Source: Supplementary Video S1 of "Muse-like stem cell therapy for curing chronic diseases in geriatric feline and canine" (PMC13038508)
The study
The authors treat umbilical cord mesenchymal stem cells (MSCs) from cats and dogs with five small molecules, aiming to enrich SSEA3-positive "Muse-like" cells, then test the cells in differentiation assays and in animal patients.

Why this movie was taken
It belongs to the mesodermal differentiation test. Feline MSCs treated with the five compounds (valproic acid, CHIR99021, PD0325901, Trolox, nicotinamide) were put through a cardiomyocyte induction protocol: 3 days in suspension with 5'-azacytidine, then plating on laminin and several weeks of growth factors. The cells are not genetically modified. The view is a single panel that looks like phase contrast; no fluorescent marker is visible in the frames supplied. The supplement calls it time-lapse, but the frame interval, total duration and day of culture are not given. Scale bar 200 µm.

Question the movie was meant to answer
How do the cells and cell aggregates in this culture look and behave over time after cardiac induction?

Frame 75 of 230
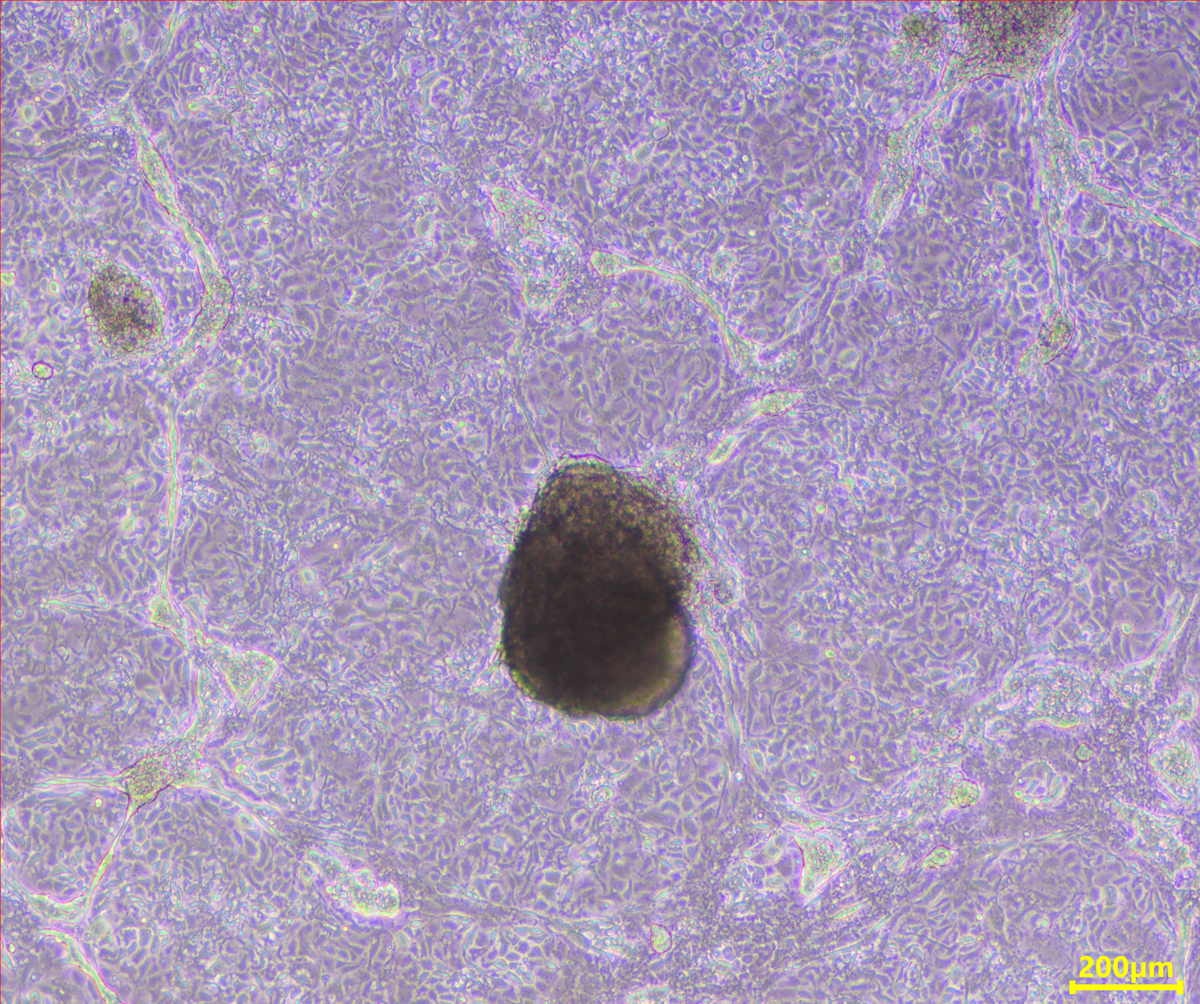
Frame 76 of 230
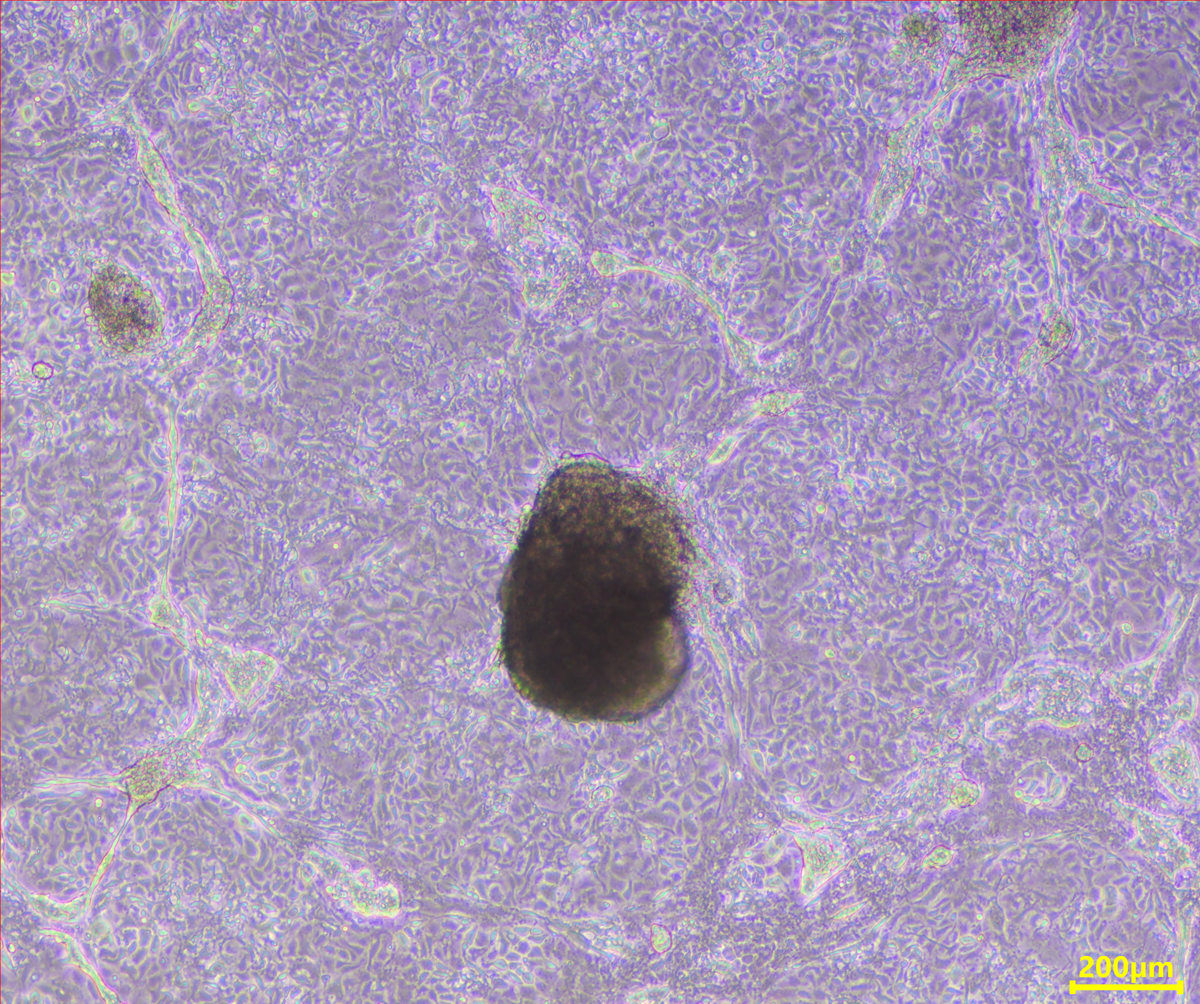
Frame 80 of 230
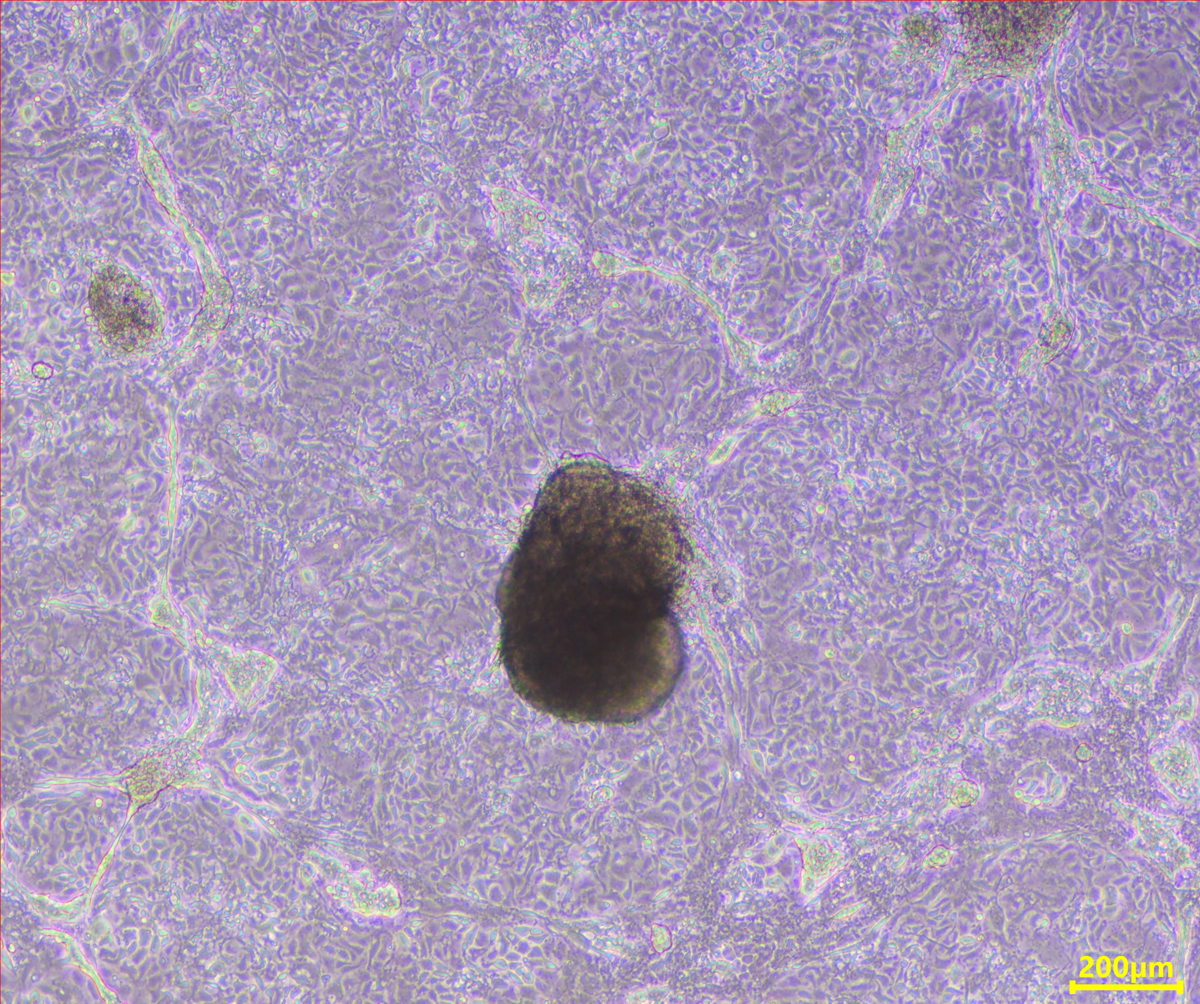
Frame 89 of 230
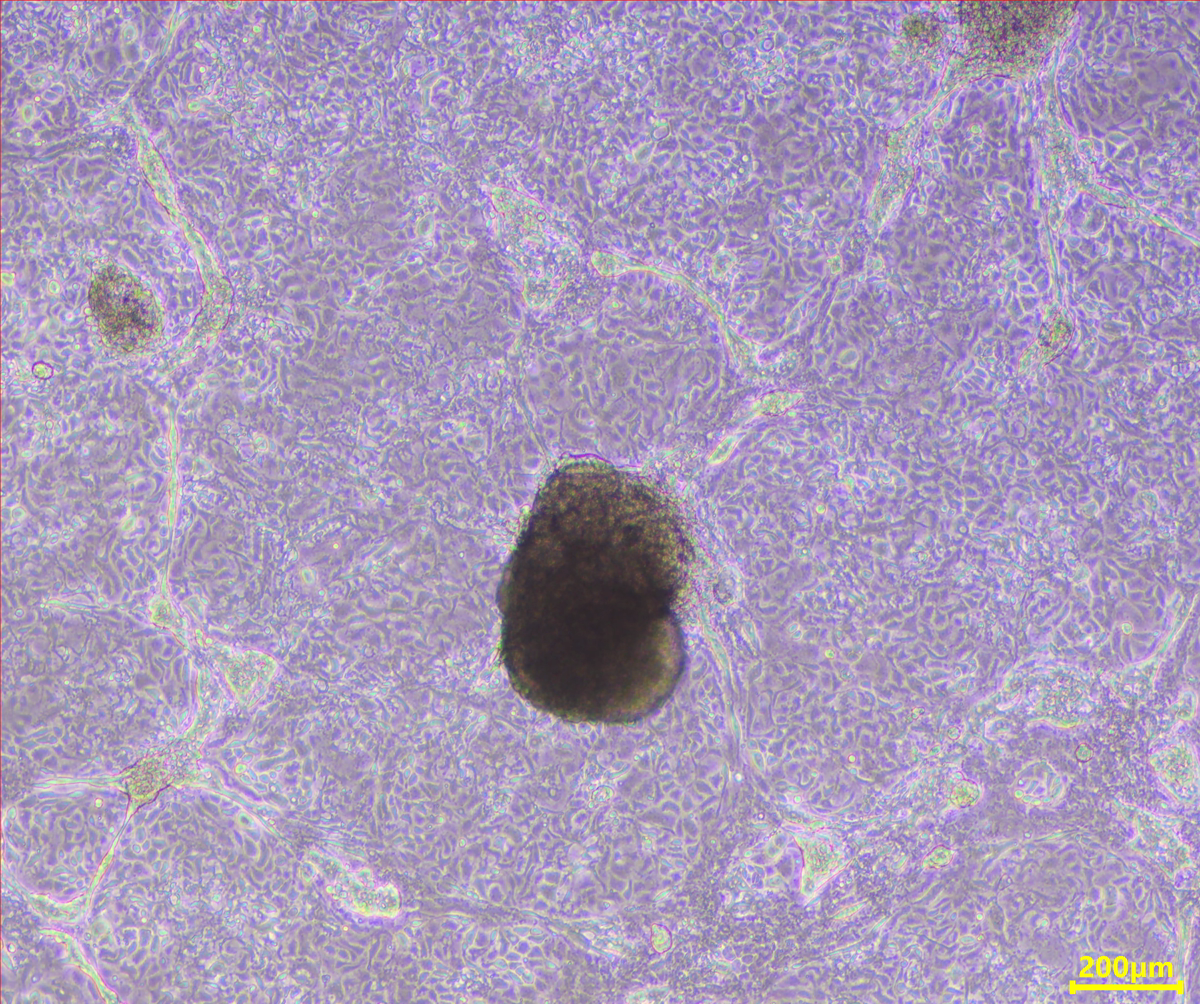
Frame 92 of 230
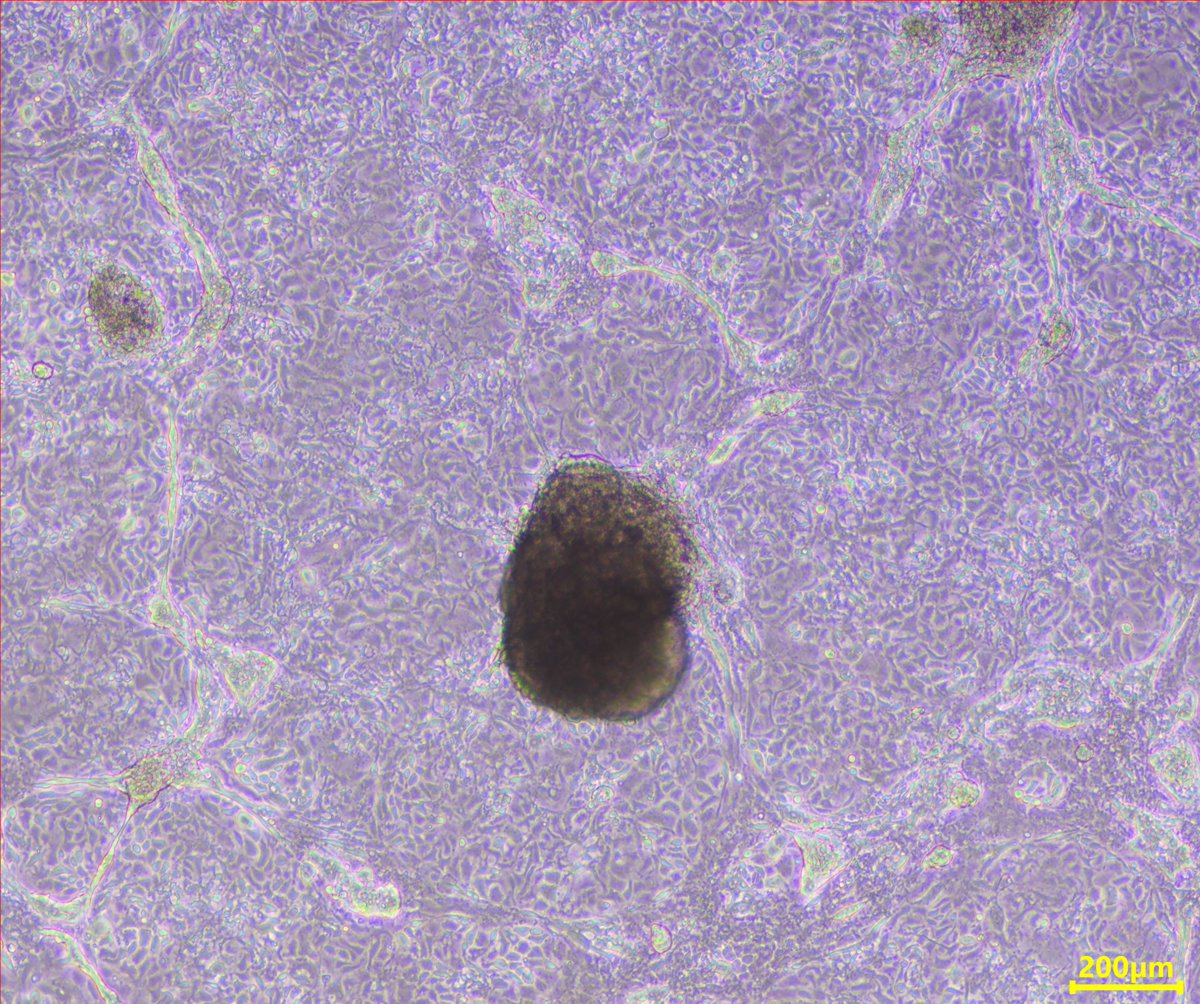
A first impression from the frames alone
Two distant aggregates and the cords between them contract in a fixed order across a motionless sheet. Seen: in both beats the main aggregate moves first (75, 177), cords follow within one to four frames, and the second aggregate begins two then three frames after the main one (77, 180). The flat sheet between them does not measurably shorten. The second aggregate also relaxes while the main one is still contracted, so it is not simply being pulled. Inference: excitation probably travels along the cords, or through a silent but electrically coupled sheet, so a mesenchymal culture may have built a pacemaker-plus-conduction layout. A source outside the field that triggers both is possible, because cord timing does not clearly increase with distance from the main aggregate.

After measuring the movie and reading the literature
Distant beating clumps fire in a repeatable order
In a culture said to come from cat umbilical-cord cells, a large clump contracts first and a second clump 1.1 mm away contracts about three frames later, with cell cords moving at intermediate or later times, in nearly the same order on both recorded beats.

What causes the sequence is untested: there is no voltage, calcium, gap-junction or cord-cutting experiment, the frame rate is unknown, and there are two beats.

What is seen is firm. The dark central aggregate contracts before a second aggregate 1.1 mm away in 2 of 2 beats. Thirteen moving clusters outside the main aggregate all start after its median, though the west cord only 0.1 frame after in the first beat, and nine clusters are one or two blocks. Their order nearly repeats (rho 0.86; 0.96 across blocks). A third, small aggregate on the left shows no detectable beat.

Two corrections. 'Two then three frames' is not biology: frame 76 matches 179 while 75 matches 177, so one frame is missing from the first beat, and the lag is about three frames both times. And onset does grow with distance from main.

The second aggregate is not pulled: it closes in on itself, shifts away from main and relaxes about eight frames earlier. Five of six cord patches also shorten in both beats; the north-east cord does not do so repeatably and may be dragged. The sheet shows no beat motion above noise, though compression could hide very small motion.

The best inference is one excitation spreading through a coupled network. A source fit blind to main's timing stays inside the field, which makes an off-screen driver unlikely. It also counts against the centre of main: the best source is near main's left edge and acceptable ones reach to the west cord. So main is the probable source, not an established one. The path, cords or quiet sheet, is open.

The single dog movie repeats delayed contraction but not the leader. A margin aggregate starts first and the large one follows after 5.3 then 3.4 frames; a small third aggregate keeps its own schedule and once coincided with the margin one by chance. Synchrony is therefore not automatic, the biggest aggregate need not lead, and two coincident beats alone would be weak evidence. Nothing supports a specialised pacemaker layout, since any connected beating tissue has an earliest site.

The paper reports beating clusters and troponin; I found no timing or coupling in Figures 1 and 2, the legends or the text read. The nearest opened work shows delayed, sometimes failing synchrony between heart-cell networks joined by fibroblasts. What is left is a new case of a known kind, with cell identity resting on the paper. A longer recording at known rate, calcium imaging, a cut cord and a gap-junction blocker would settle source and path.

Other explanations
1. Pulling by main. For: NE cord moves towards main and does not repeatably shorten, so pulling may explain that patch. Against for the second aggregate: it converges on itself, moves away from main and relaxes eight frames earlier; the sheet between shows no beat motion. About 3% for distant sites.

2. Source outside the field driving both. For: the field is cropped and the second aggregate cut by the edge. Against: source fits allowed anywhere land inside the field; the right margin is last. About 15%. A source in the W cord or out of focus is a separate 25%.

3. Independent oscillators coinciding. For: in Video_2 two aggregates started together once (26.6, 26.6) and then diverged; each pair here has only two beats. Against: 13 clusters keep nearly the same order twice, and no off-beat local cluster of contractions appears. About 2% here; perhaps 15-20% for the bottom-left/central pair in Video_2.

4. Codec or frame-timing artefact. For: one frame is missing in beat 1, and 50-80% of quiet-tissue pixels are unchanged between frames. A frame missing from both beats would be invisible. Against for the lag: in beat 2 the second aggregate stays at baseline for three frames while main rises. Under 3% for the lag; the beat-to-beat difference in lag is an artefact.

5. Camera or stage motion: excluded by near-zero global shift.

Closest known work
NEAREST OPENED: PMC3123623. Two cardiomyocyte networks joined by fibroblasts beat in synchrony with delay; velocity falls from about 1 m/s to 0.02-0.18 m/s with one fibroblast, and synchrony is sometimes lost. Same: delayed, sometimes failing coupling. Differs: chip, electrodes, primary heart cells, distances of 60-180 µm.

PMC10538996 (review, passages): fibroblast inserts carry activation up to 300 µm; scattered myocytes may be 'repeater stations'. Same: a mechanism for the gaps. Differs: 1.1 mm here, no such culture.

PMC7810870 (passages): beating clusters from mouse adipose stromal cells contract synchronously and express connexins 40 and 43. Same: stromal source, coupled beating. Differs: within a cluster, no lag between aggregates.

Abstract only: PMC8178324 (synchronisation in clusters), PMC6895104 (image correlation for synchronicity and propagation), PMC5290532 (beating rat adipose cells).

LEFT AS NEW: a measured activation order across separate aggregates and cords, in one movie with two beats, from a culture described as cat umbilical MSCs, with a different leader in one dog movie. No such report appeared in 8 searches of titles and abstracts.

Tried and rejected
Beat 2 conducts more slowly: rejected, a missing frame in beat 1 explains it.
Missing frame checked with drifting debris: inconclusive, steps too irregular.
Source at the centre of main: fits worse than a source near its left edge (13.6 against 6.6).
Hidden sheet motion: far-field beat fields correlate at 0.60, but sheet patches only -0.09 to 0.22, within null scatter, so the signal is from cords.
Off-beat contractions in the main movie: only scattered single blocks, several near the codec refresh.
First Video_2 lag estimates: baseline included the bottom-left contraction; replaced by checks.
Absolute speed: not computed, frame rate unknown.
Not run: quiet-window null for divergence; a chance rate for single-block clusters.

